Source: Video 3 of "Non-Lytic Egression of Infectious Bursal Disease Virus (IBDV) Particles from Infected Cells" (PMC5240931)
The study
The authors infect cultured QM7 cells (quail muscle myoblasts) with IBDV, a non-enveloped chicken virus. They compare a virus that makes the non-structural protein VP5 (WT) with a mutant that does not because of a single point mutation (VP5-KO), and test what VP5 does during the replication cycle.

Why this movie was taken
It belongs to a set of three live recordings (mock-infected, WT, VP5-KO) used to follow cell death over time. This one is the VP5-KO infection (3 PFU per cell) of a preconfluent monolayer. Grey is the transmitted-light view of the cells. Green is IncuCyte Cytotox Green, a dye that cannot enter intact cells; it enters when the plasma membrane is damaged and binds DNA. Single panel, one field, 10x objective, imaged every 30 min from 0 to 48 h after infection; clock printed at lower right (day, h:min). Many file frames are repeats (about 97 distinct). No scale bar given.

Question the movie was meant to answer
When, and in how many cells, does the plasma membrane become damaged in a culture infected with virus lacking VP5?

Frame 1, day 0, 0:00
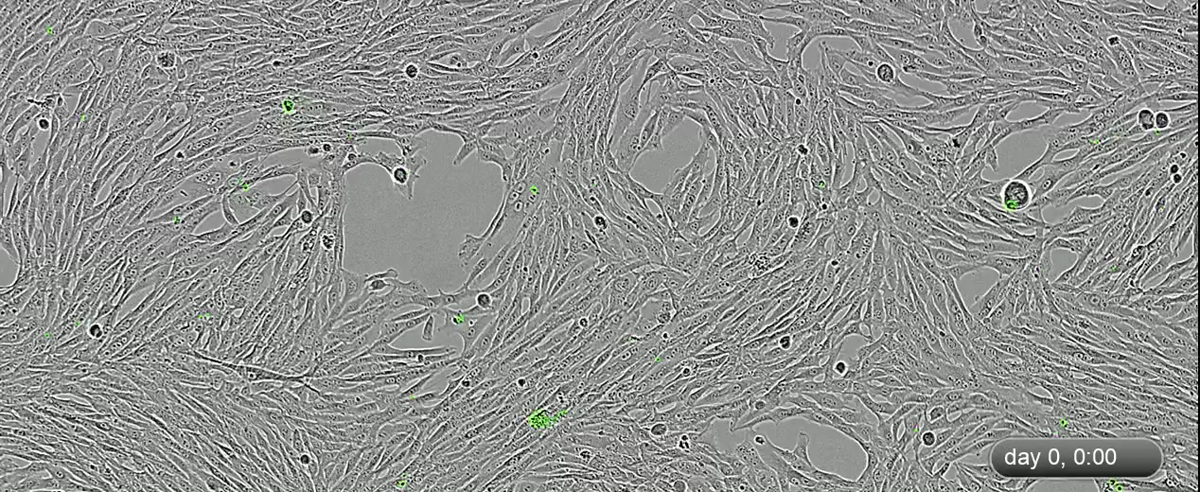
These QM7 myoblasts form a living, nearly closed sheet, and almost all of them still keep Cytotox Green out. They lie as long spindles packed side by side in curving streams, as crowded myoblasts do, with clear nuclei and nucleoli and a few cell-free spaces that remain because the layer is not yet confluent. The scattered round cells could be dividing, loosely attached or dying; one frame cannot separate these.

IBDV carries a double-stranded RNA genome inside a bare protein capsid. From other work, it enters by endocytosis, copies its RNA and assembles progeny in the cytoplasm, and lacking an envelope it was long expected to leave by bursting the cell. VP5 is dispensable for replication in culture, collects at the plasma membrane, and has been linked both to cell death and to virus release. Here the virus cannot make it, so the dye asks when the host membrane fails without VP5.

At time zero the virus has had too little time to kill. The sparse dye-positive specks and one small cluster, mostly smaller than an intact nucleus, are therefore probably DNA from cells that died earlier or during handling. They set the background against which later death must be judged.

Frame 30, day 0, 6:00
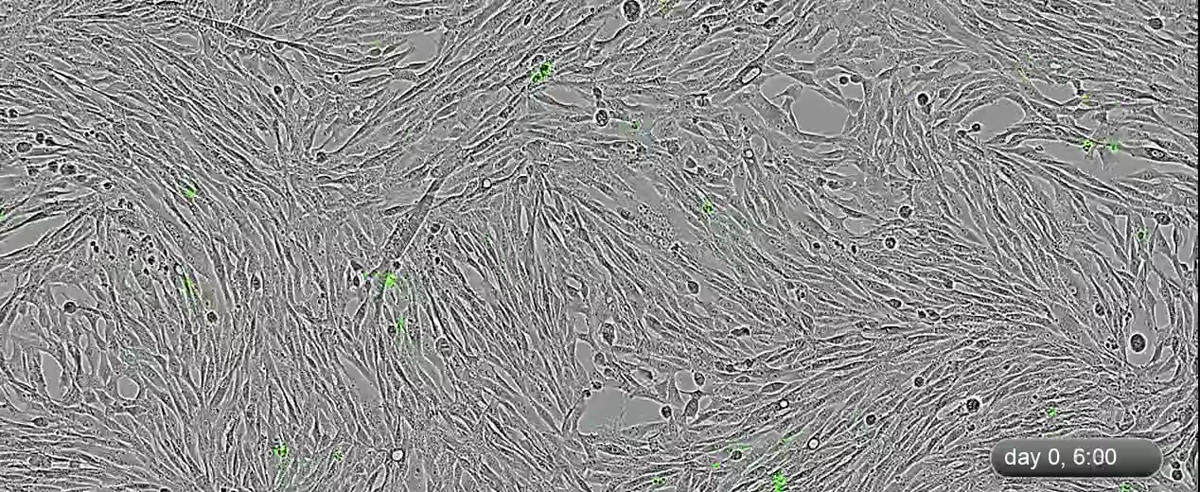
The infected myoblasts keep their plasma membranes intact and go on behaving as a healthy sheet through the first six hours. Dye-positive DNA remains confined to sparse specks and clusters. Most of these can be followed from the first hours, and only a few small ones are added, so lysis has barely risen above background. The cells still migrate and spread: the gap in the upper right part of the sheet narrows to about half its width as bordering cells push in. The large space seen at time zero left the view when the field shifted, so it was not closed by cells. Round cells, some paired, come and go without taking up dye, as expected if many are dividing. One broad, granular, elongated cell is possibly a fused myotube.

From other work, these are the hours of IBDV entry, transcription and early protein synthesis. Replication is probably under way but invisible to this dye, and without the mock and WT movies the delay cannot be credited to missing VP5.

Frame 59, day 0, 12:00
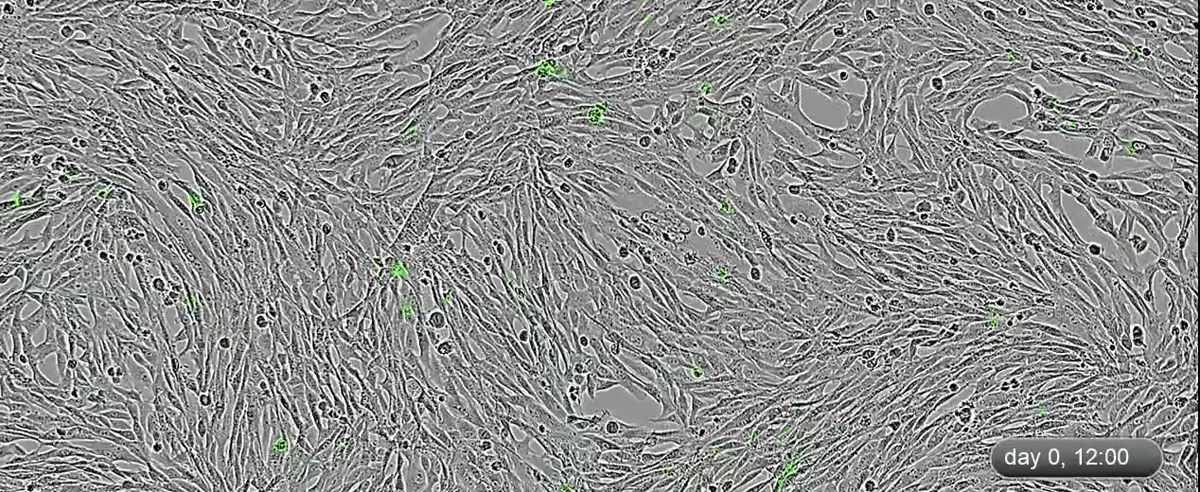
The myoblast sheet is still intact, but the first signs of cell damage now rise a little above background. Dark rounded cells nearly double between 9 and 12 hours, while they do not increase in the mock culture, so much of this rounding is probably a response to infection. A few new dye-positive bodies appear, including some near the left edge and upper right. Near the long-standing cluster at upper centre, a large round cell excludes the dye from at least 6:00 to 9:30, beside a small positive body that appears by 8:00. By 10:00 a dye-positive cell of similar size occupies its site, probably the same cell losing its membrane barrier within half an hour. A mitotic cell would usually divide or flatten within an hour or so, so not all round cells are dividing, as I had favoured.

At 3 PFU per cell, roughly 95% of cells should have received virus if all are equally susceptible. Yet nearly all spindles remain attached and dye-free, as does the broad granular cell. Infected cells are probably making viral RNA and protein, perhaps new particles, behind intact membranes.

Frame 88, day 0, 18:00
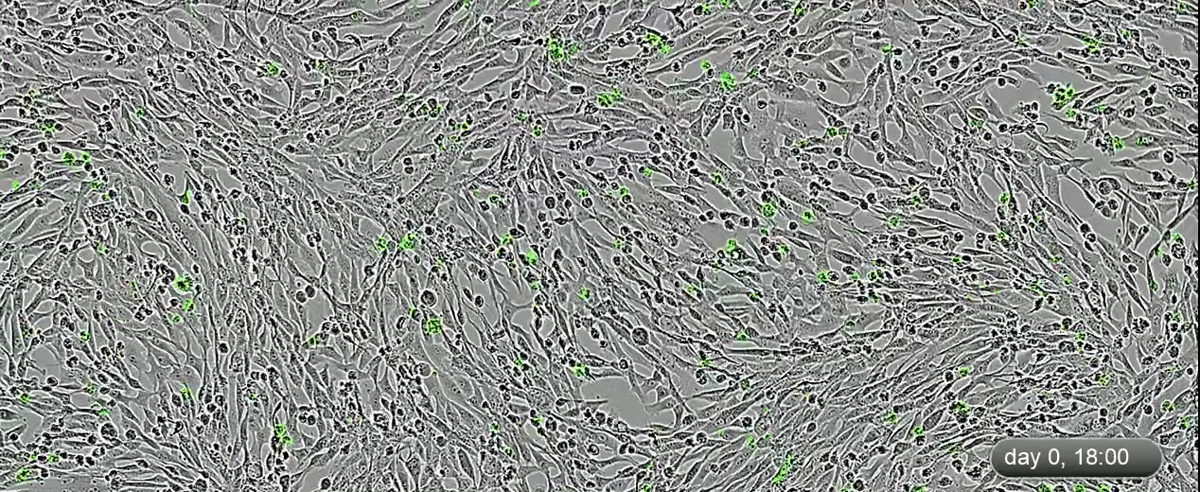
The infected myoblasts have moved from scattered damage to culture-wide injury, although most still exclude Cytotox Green. Dark, shrunken round cells accumulate steadily and roughly triple over these six hours, fastest late in the interval. Dye-positive sites rise about fivefold, mostly after 14:30. Remaining spindles become thinner and less tightly packed.

Rounded cells far outnumber dye-positive ones, fewer than a tenth of the compact dark bodies having taken up dye, so detachment and shrinkage generally seem to come before membrane failure. That order fits apoptosis followed by secondary lysis, though this dye cannot identify the death pathway. Affected cells appear throughout the field rather than spreading from one focus, as expected if most were infected together but progress at different rates.

In other work, the capsid protein VP2 made alone activates the RNA-sensing kinase PKR and apoptosis, while viral VP3 blocks this (PMC3467284). Either arm could act here, since this virus makes no VP5. The mock culture stays at background, so the injury is viral and VP5 is not required for it to begin. The WT culture already has about twice the dye-positive area at this hour, although that compares one field of each.

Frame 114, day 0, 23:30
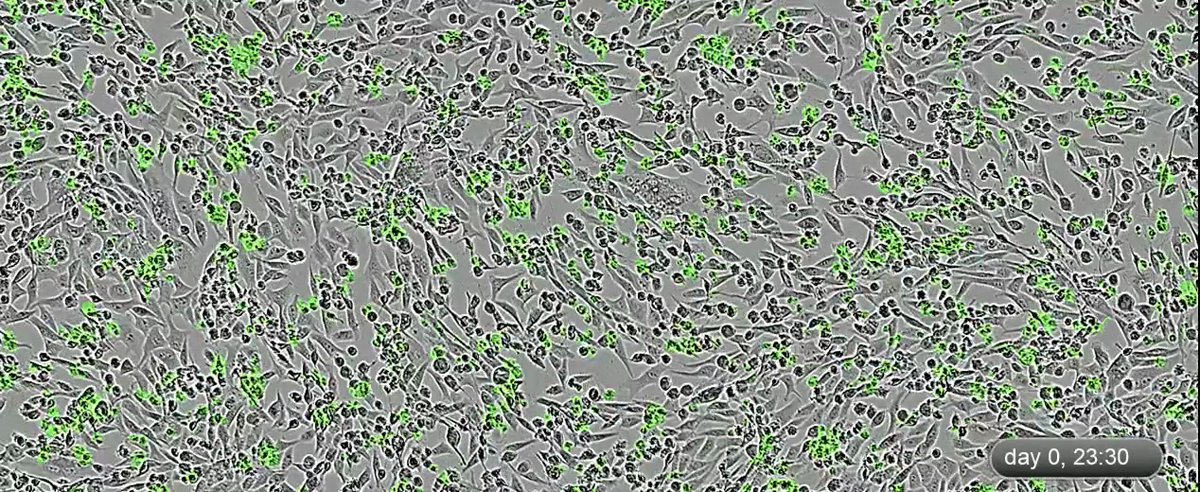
Membrane failure now catches up with the earlier rounding, and the myoblast sheet breaks apart. Dye-positive sites rise several-fold, with the increase clearest from about 20:30, while the spindle streams thin and bare substrate opens throughout the field. Rounded cells gather in clumps. In the lower part of the left side, one such clump, mostly dye-excluding at 18:00, is probably the one that becomes strongly dye-positive by 21:30. This supports shrinkage preceding lysis, often by hours. With few or no phagocytes to clear them, apoptotic cells would be expected to lyse secondarily, although primary necrosis in some cells remains possible.

Many rounded cells still exclude dye, so more lysis is likely. Flat and spindle-shaped survivors persist among the dead, as does a long cell with several nuclei in a row, which strengthens the myotube guess. They may be uninfected, resistant or simply slower. Broken membranes could release stored virus, but the dye cannot show whether virus left earlier.

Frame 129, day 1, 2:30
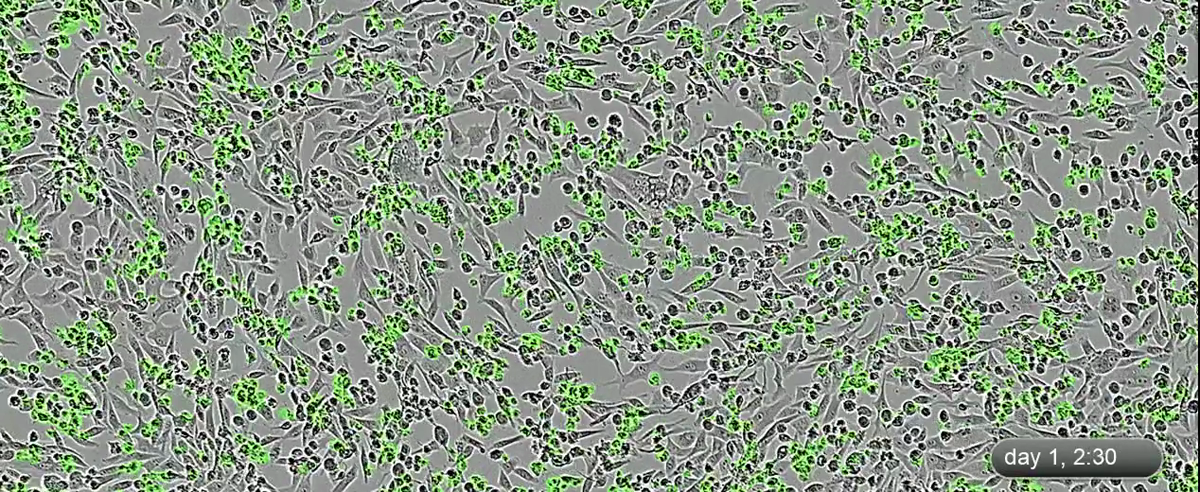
Membranes keep failing across the infected culture, mainly among myoblasts that had already rounded up. Dye-positive area rises by about 60% in three hours, from roughly 10% to 17% of the field, gradually and throughout it. On the left side, a loose clump of dark, shrunken cells that mostly excluded dye at 23:30 becomes largely positive between about 0:30 and 1:30, again placing shrinkage before lysis. This still fits late apoptosis without proving it.

Near the centre lies a second broad granular cell, distinct from the elongated one followed since the first hours. It carries coarse, bubble-like compartments throughout and pulls in slightly, yet its membrane still excludes dye. A smaller rounded body, also bubble-filled and dye-free, stands beside it by 2:30. Both are probably stressed; vacuolation and surface blebbing are both possible.

Flat and spindle-shaped cells with clear nuclei persist beside the dead, so neighbouring lysis does not immediately kill them. Some may now meet virus released from broken cells, but this movie shows neither release nor reinfection. The mock culture remains at background, so loss of VP5 has clearly not prevented widespread virus-induced membrane failure.

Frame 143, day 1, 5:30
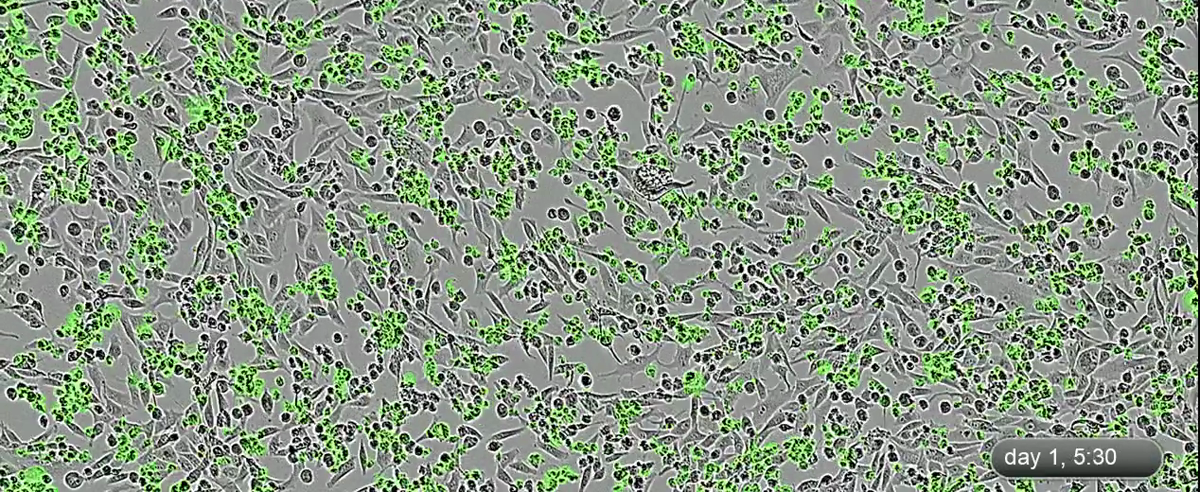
Membrane failure continues, but the dye-positive area now grows by only about a fifth, more slowly than around the end of day 0. Many myoblasts that had already rounded have lysed, yet the rounded pool is not exhausted. On the left side, one dark clump still mostly excludes dye after three hours, so the delay from shrinkage to rupture varies widely between cells.

The broad granular cell near the centre stays spread until about 4:30, then becomes a compact, dark body packed with bubble-like compartments by 5:30, still without obvious dye entry. The rounded, bubble-filled neighbour moves onto its edge and can no longer be told apart by 5:00, so the compact body may include both; whether they fused cannot be seen. The retraction of the spread cell supports the idea that it was injured, and again places shrinkage before membrane failure.

Feathery dye-positive patches, broader than a condensed nucleus, appear at upper left by 3:00 and later at lower centre. They are possibly loosened DNA spilling from ruptured cells, although out-of-focus debris could look similar.

Flat and spindle cells remain intact among the dead. Continued death probably reflects slower infected cells, perhaps with some infected later, which this dye cannot distinguish.

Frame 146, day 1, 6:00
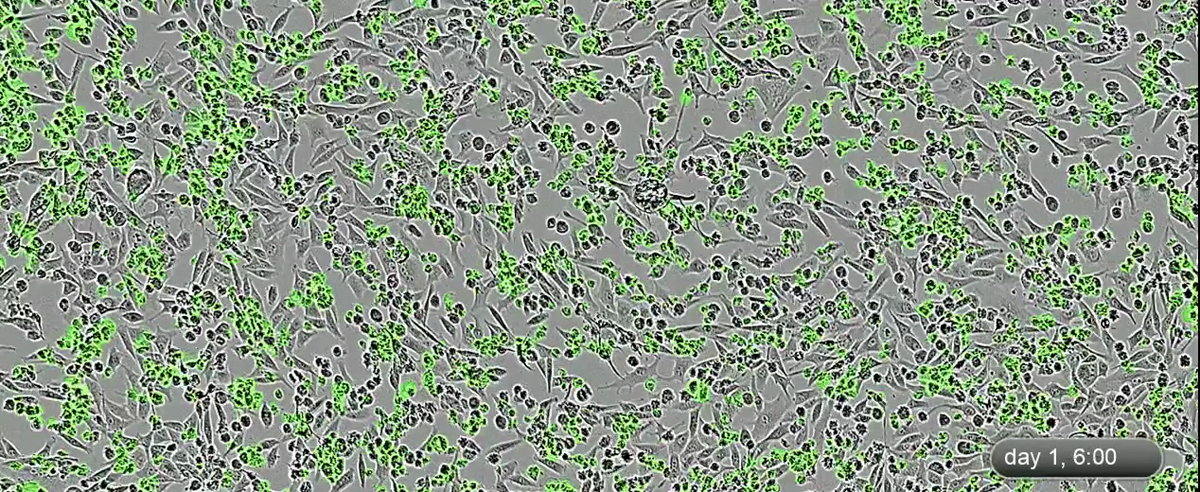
Membrane failure advances little in this half hour: the dye-positive clusters keep nearly the same extent, and a small shift of the view limits finer counting. The left-side dark clump still contains many dye-excluding cells, so some rounded myoblasts continue to hold their membrane barrier hours after shrinking.

The broad granular cell near the centre draws in further, from a tapered body to a nearly round one, while its bubble-filled mass still excludes dye. Its collapse therefore continues ahead of any detectable rupture.

On the left side, a large round granular cell appears where flat cells lay at 5:30. A spread cell may have quickly rounded up, or a loose one drifted in. Intact spindles remain around it, leaving cells still at risk of later lysis.

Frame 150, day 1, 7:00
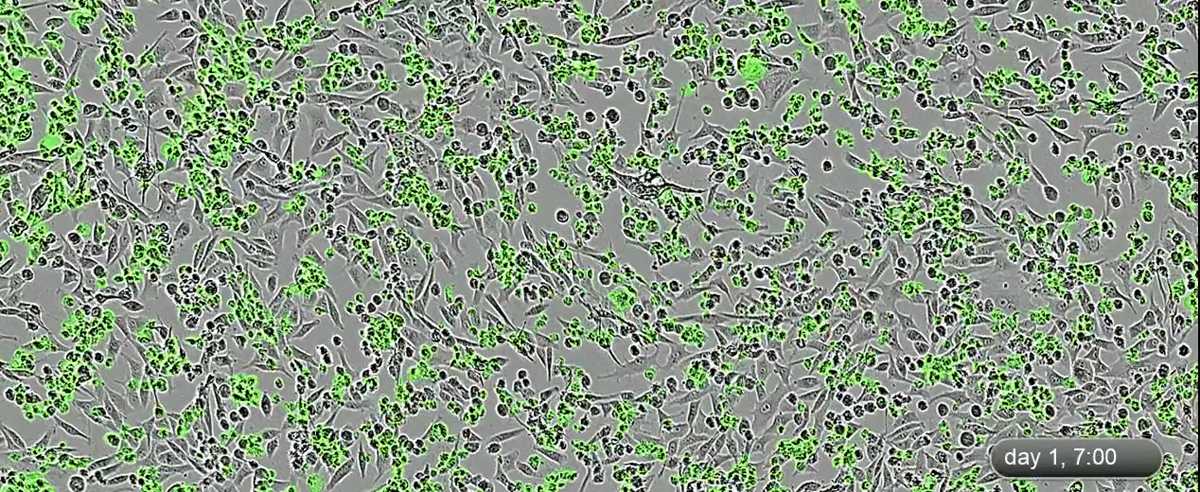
Membrane failure continues cell by cell, with only a slight rise in the culture-wide dye-positive area over this hour. The clearest rupture is in the upper part of the sheet, right of centre. A dark, granular, tapered cell there pulls into a rounder, bubble-studded body by 6:30, still dye-free. By 7:00 a broad, smooth dye-positive body occupies its site and the long process of the cell is gone. This is probably the same cell retracting and then rupturing within half an hour, far faster than in the dark clumps. The signal is wider than the compact positive nuclei around it, so it is probably swollen or spilled chromatin, though overlying debris cannot be excluded. A large round cell and a triangular flat cell next to it stay intact.

The broad granular cell near the centre does not keep rounding. It becomes smaller and irregular, with tapered processes and bright bubbles, and still shows no clear dye entry. The large round granular cell on the left appears to shrink into a dark body with thin processes by 7:00. If it is the same cell, rounding up is likelier than drifting in.

The left-side dark clump still mostly excludes dye, so shrunken cells can hold their barrier for many hours.

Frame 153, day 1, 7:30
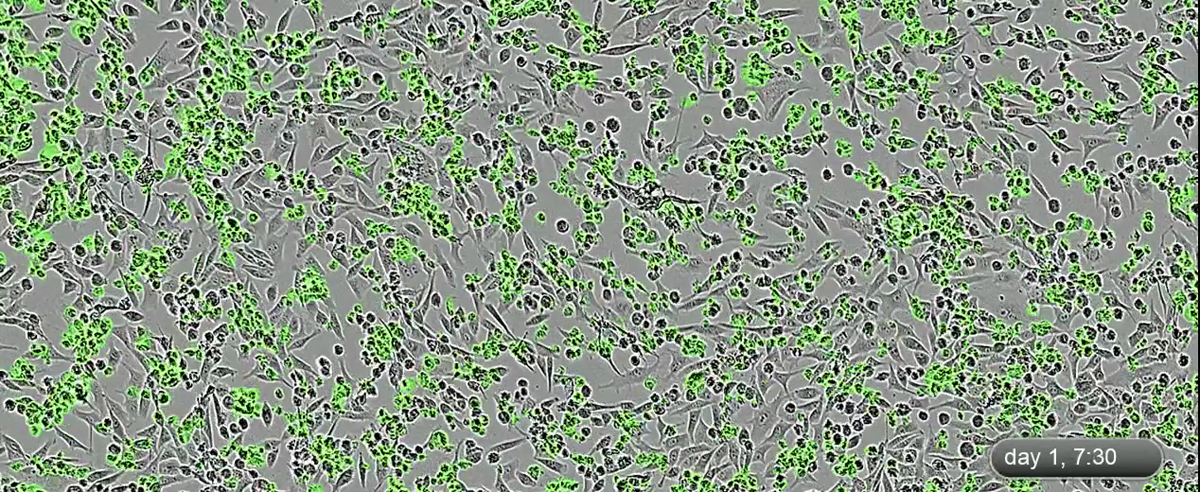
Membrane failure barely advances in this half hour, and loose dead material now blurs the tally of cumulative lysis. At lower centre, a broad, granular dye-positive body lies over a pale flat cell at 7:00, although it was absent at 6:30, and it is gone by 7:30 with the flat cell still spread beneath. A ruptured cell would not reseal and lose its stained DNA this way. The body was therefore probably a loose corpse or clump drifting through, not a cell that lysed at that place.

The broad positive body in the upper part stays where the tapered cell collapsed, but its texture changes from smooth to clumped. Chromatin of a ruptured cell loosening or breaking up would do this; a loose cluster of dead cells settling there remains possible. The position still favours rupture of that cell.

The vacuolated cell near the centre stays collapsed without clear dye entry, and the left-side dark clump still mostly holds its barrier. Spindle cells remain intact throughout, so nearby corpses do not by themselves break healthy membranes.

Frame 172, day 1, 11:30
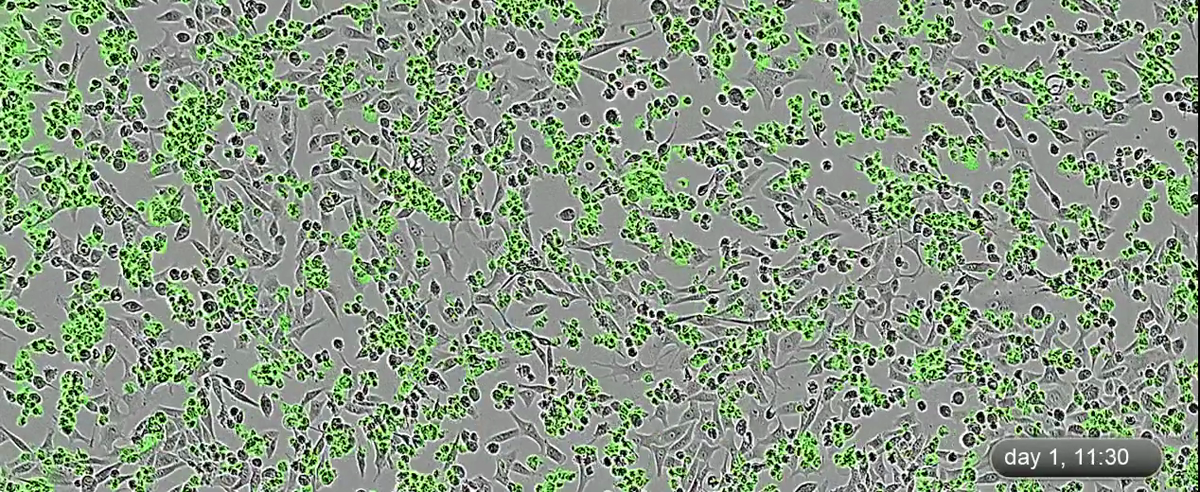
Two long-holding collapsed cells now lose their membrane barrier in the same half hour, while the culture-wide dye-positive area rises by only about a tenth over the interval. The vacuolated cell near the centre stays dark, bubble-filled and dye-free to 10:30; by 11:00 a broad dye-positive body fills its exact site and its tapered processes are gone. On the left, the shrunken cell with thin processes is also dye-free at 10:30 and replaced in place by a swollen positive body at 11:00, which has shifted against a nearby round cell by 11:30. Both are probably ruptures in place, which completes the order of retraction, vacuolation and finally lysis. Signal this broad could come from swollen or spilled chromatin, or from several nuclei if these cells had fused.

The left-side dark clump, which resisted for many hours, becomes partly positive by 11:30, supporting delayed secondary lysis without excluding necrosis. Upper left of centre, the elongated granular cell followed since the first hours develops large bright compartments, distinct by about 9:30, and still excludes dye. Flat and spindle cells persist intact throughout, so death remains incomplete; whether these are resistant, late-infected or uninfected cannot be told.

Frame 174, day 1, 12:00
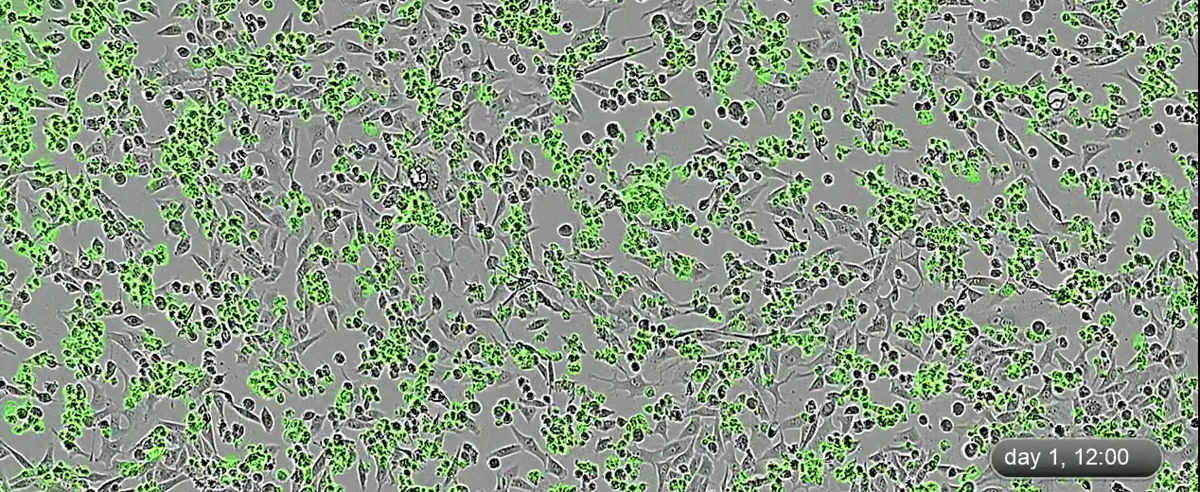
Membrane failure makes little net progress in this half hour. The culture-wide dye-positive area is nearly unchanged, and the compact, shrunken positive cells mostly stay in place.

Dead cells differ in how firmly they are held. On the left side, the swollen positive body that had shifted against a round cell is gone by 12:00, leaving compact positive cells beside a round cell that now looks dye-free. The body was probably the corpse of the thin-process cell drifting away, and the round cell was probably intact all along, merely overlain. A broad signal is therefore an uncertain marker of which neighbouring cell lysed. The broad positive body near the centre stays on the site of the vacuolated cell, as expected if that cell ruptured there and remains attached. A smaller diffuse patch appears in the lower left clump, possibly a fresh rupture.

Spindle and flat cells stay attached and dye-free among the dead, as do many rounded cells, leaving both groups as possible sources of later lysis.

